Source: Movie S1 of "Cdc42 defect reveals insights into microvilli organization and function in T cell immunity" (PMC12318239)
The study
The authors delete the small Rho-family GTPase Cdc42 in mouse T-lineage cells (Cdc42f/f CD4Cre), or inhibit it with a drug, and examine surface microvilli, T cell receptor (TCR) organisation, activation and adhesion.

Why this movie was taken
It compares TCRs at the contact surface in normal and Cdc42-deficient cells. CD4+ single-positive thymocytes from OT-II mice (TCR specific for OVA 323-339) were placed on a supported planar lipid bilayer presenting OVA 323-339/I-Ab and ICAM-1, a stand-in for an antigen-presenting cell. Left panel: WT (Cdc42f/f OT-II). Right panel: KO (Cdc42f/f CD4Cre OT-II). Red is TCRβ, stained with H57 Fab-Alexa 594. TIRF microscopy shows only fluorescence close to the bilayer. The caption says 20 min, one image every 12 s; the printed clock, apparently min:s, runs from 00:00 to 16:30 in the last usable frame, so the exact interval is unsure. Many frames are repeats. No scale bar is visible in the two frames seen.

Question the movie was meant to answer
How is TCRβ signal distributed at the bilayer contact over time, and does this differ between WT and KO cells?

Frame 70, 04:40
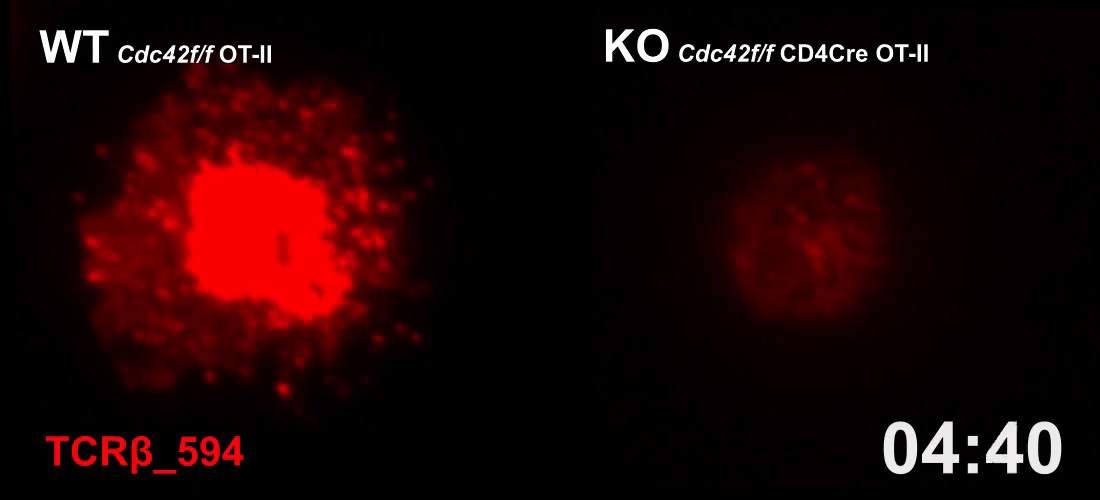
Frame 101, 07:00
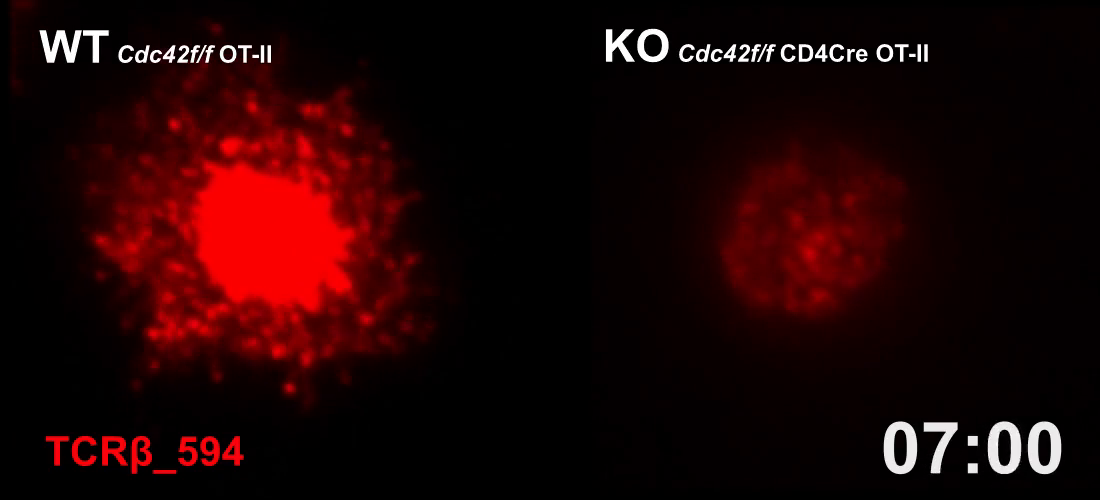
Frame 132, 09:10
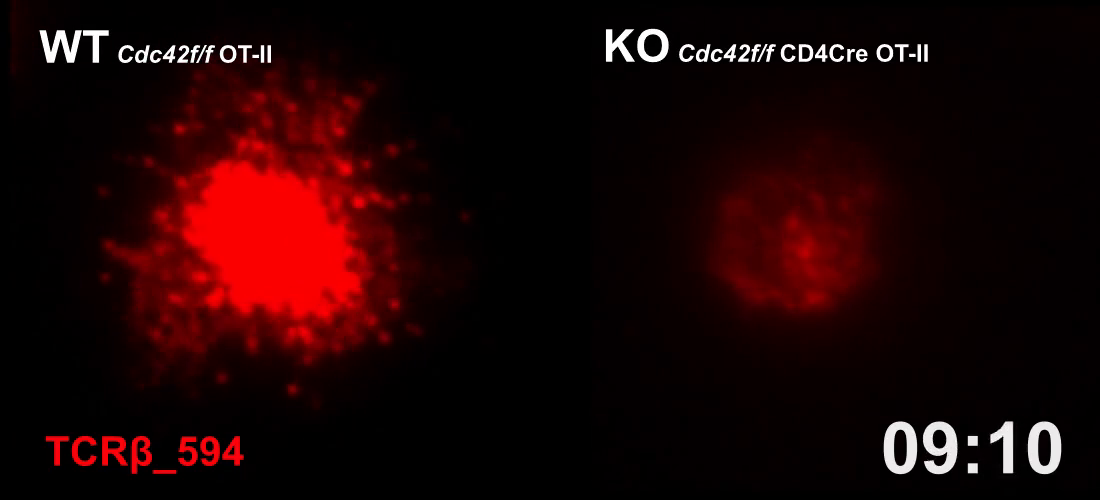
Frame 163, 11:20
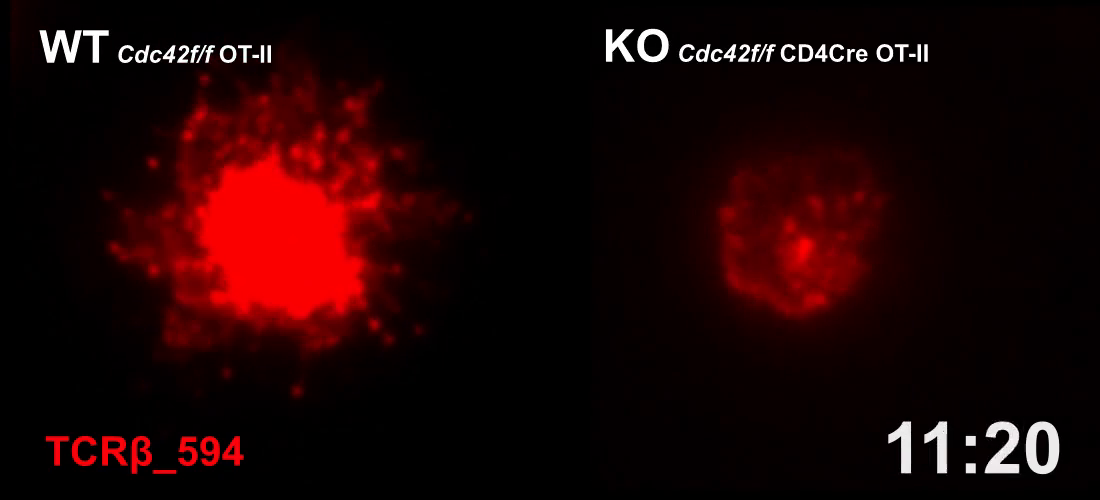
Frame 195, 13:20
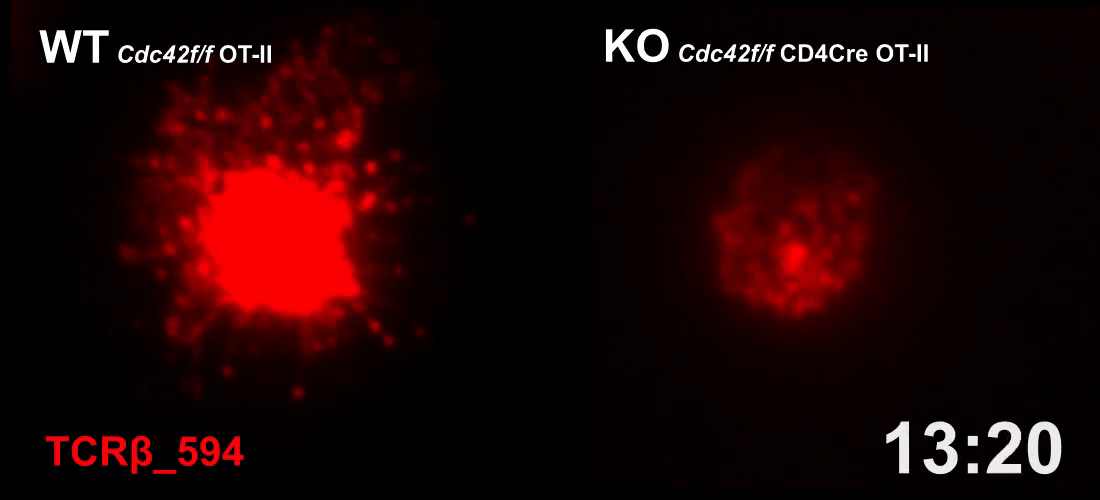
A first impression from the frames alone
TCRs reach the centre in repeated batches, each linked to a local cycle of sheet extension, punctum formation and retraction. Seen: dim, nearly even TCRβ sheets extend (about 04:30-05:10, 07:50-08:20, 09:10-09:50, 11:20-12:10, 15:30-16:30). Puncta then appear in them, and in the clearest cases (07:30-08:20 and 13:50-14:40) a crowded zone forms against the accumulation and fuses with it as the margin there withdraws. Established: microclusters form peripherally and move inward on actin flow, usually described as fairly continuous. Inference: after the first gathering, this thymocyte may re-scan the bilayer sector by sector, with each collapsing sheet acting as a receptor harvest. Retraction would then be a transport step rather than only loss of contact. The WT-only cycling also suggests a way that Cdc42 loss could limit receptor supply.

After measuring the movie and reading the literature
T cell edge retraction modestly quickens receptor inflow
In one normal T cell that had already gathered its antigen receptors at the centre of its contact, the edge kept pushing out and pulling back in places, and receptor clusters next to the centre flowed inward faster during pulling back in 5 of 7 testable episodes, although inflow continued at all other times.

The tests that would decide this (an unsaturated core, F-actin or myosin, a membrane dye, more cells) cannot be run: the movie has one wild-type cell, one knockout cell and one channel. The test for discrete batches was run and came out against them.

A T cell on an antigen-bearing bilayer sweeps its receptors into a central mound. The first reader proposed that this thymocyte then keeps extending thin sheets whose collapse delivers receptors in batches.

The sheets are real. With repeated frames removed (100 images), the margin advances and withdraws locally on several sides, in eight connected lobes, almost regardless of threshold. The step from even sheet to puncta is weak: brightness dips and recovers, texture rises slightly.

Texture beside the mound moves inward at 2.0 px per image while the local margin retracts, against 1.0 still and 1.1 extending. Retraction was faster than extension in 5 of 7 testable lobes beside the mound and 6 of 6 further out. One lobe clearly reversed. No time shift of 61 reproduces the difference, and the opposite margin predicts nothing. The gain falls to about 1.2-fold when the margin is at least 80 px from the mound, direct correlation is only 0.14, and spot tracking gives a small effect. Shared pixels may therefore explain part of it. Sideways cell movement does not, because the mound edge advances toward the retracting margin.

Retraction takes 32% of measured sector-time and carries 47% of flux; the rest arrives while the margin is still or advancing. The 67 tracked arrivals are not bunched, windows after margin peaks are not enriched, and no fixed delay was found. The reader's refuting condition, equal inward speed in both phases, is not met, but the difference is modest.

The best reading is ordinary lamellipodial cycling over a continuous inward stream, modestly faster during local retraction. What is seen is movement of TCR signal; the motor, and any gain in receptor at the centre, are untested. A wild-type-only cycle is insecure: the dimmer knockout cell has faint lobes and almost no net flow.

The paper's kymograph shows late margin reappearance and inward streaks that the passages I read do not discuss, and its Arp2/3 inhibitor left microclusters intact. The nearest paper opened, PMC4923147, already describes continuous supply from lamellipodial edges; margin oscillation and contraction-driven gathering are also published. What remains is inflow split by local margin phase, in one cell: a modest lead.

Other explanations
(1) Batch harvest, with retraction as the transport step: about 0.1. For: faster inflow and about twice the arrivals in retraction; near-core signal is highest 10-12 images after margin extension (r 0.24 for margin, 0.28 for outer signal). None of the random shifts matched the first, but only about 45 shifts are distinct, and the second is not significant (p 0.118). Against: 53% of flux arrives without retraction, arrivals are not bunched, post-peak windows are not enriched, near-core brightness varies only about 8% around events.
(2) Folded or closer membrane (TIRF height, membrane density): about 0.25 as a contributor to the brightness changes; untested without a membrane dye. Radial displacement of texture argues against it as sole cause.
(3) Margin and flow measured from the same pixels: about 0.25 as a contributor. The effect falls from -0.92 to -0.34 with at least 80 px between core and margin, though none of 61 shifts matches even that.
(4) Whole-cell sideways shift: about 0.03. Opposite margins correlate at -0.10, the opposite margin predicts no flow, and the core edge moves outward on the retracting side.
(5) Drift, repeated frames, saturation: drift of about 0.2 px/image corrected, repeats removed; saturation limits core measurement but does not create lobes.

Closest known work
Nearest: PMC4923147 (opened), a review: TCR microclusters are continuously generated at the lamellipodial edge and move inward to the cSMAC. Same supply route; no split by margin phase in the passages read. Left as new: only the modest dependence of inflow on local margin phase, in one cell.
PMC3421155 (opened): cites dSMAC contractile oscillations as a sign of periodic myosin II activation (Dobereiner 2006; Sims 2007, not opened). Same cycles; not linked to sector inflow in the passages read.
PMC7049817 (opened): lamellar protrusion-retraction kymographs and lifetimes at T cell synapses, in F-actin; no TCR influx by phase in the passages read.
PMC10715734 (opened): B cell contraction makes lamellipodium-derived actin foci move inward and raises receptor density in clusters. Same idea; another cell type and whole-cell contraction.
PMC5560663 (opened): actin flow and actomyosin arcs move TCR microclusters in primary mouse T cells; no local cycles in the passages read.
PMC12936205 (opened): actin waves carry some TCR microclusters outward; opposite direction.
PMC4167701 (opened): lamellipodial cycles and fibroblast adhesions; analogy only.

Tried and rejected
Bunched arrivals: not found. Arrivals after margin peaks (0-12 images): not enriched (rate ratio 1.24, null 0.57-1.50). Fixed delay to a near-core peak: scattered from -5 to 14 images. Rotating wave: weak counter-clockwise ridge, r about 0.15, too few lobes. 'WT-only' cycling: 1 KO against 49 WT peaks of 18 px or more at the same threshold, but 9 KO at a dimmer threshold, and 20 against 60 at 12 px; the KO contact is dimmer and smaller, so unmatched. KO coupling: retract -0.28, still 0.01, extend -0.13, too small to interpret. Doubling of inflow: withdrawn, since the gain is about 1.2-fold when the margin is far from the core. Positive control: early spreading flow -2.99 against -1.48 px/image later.

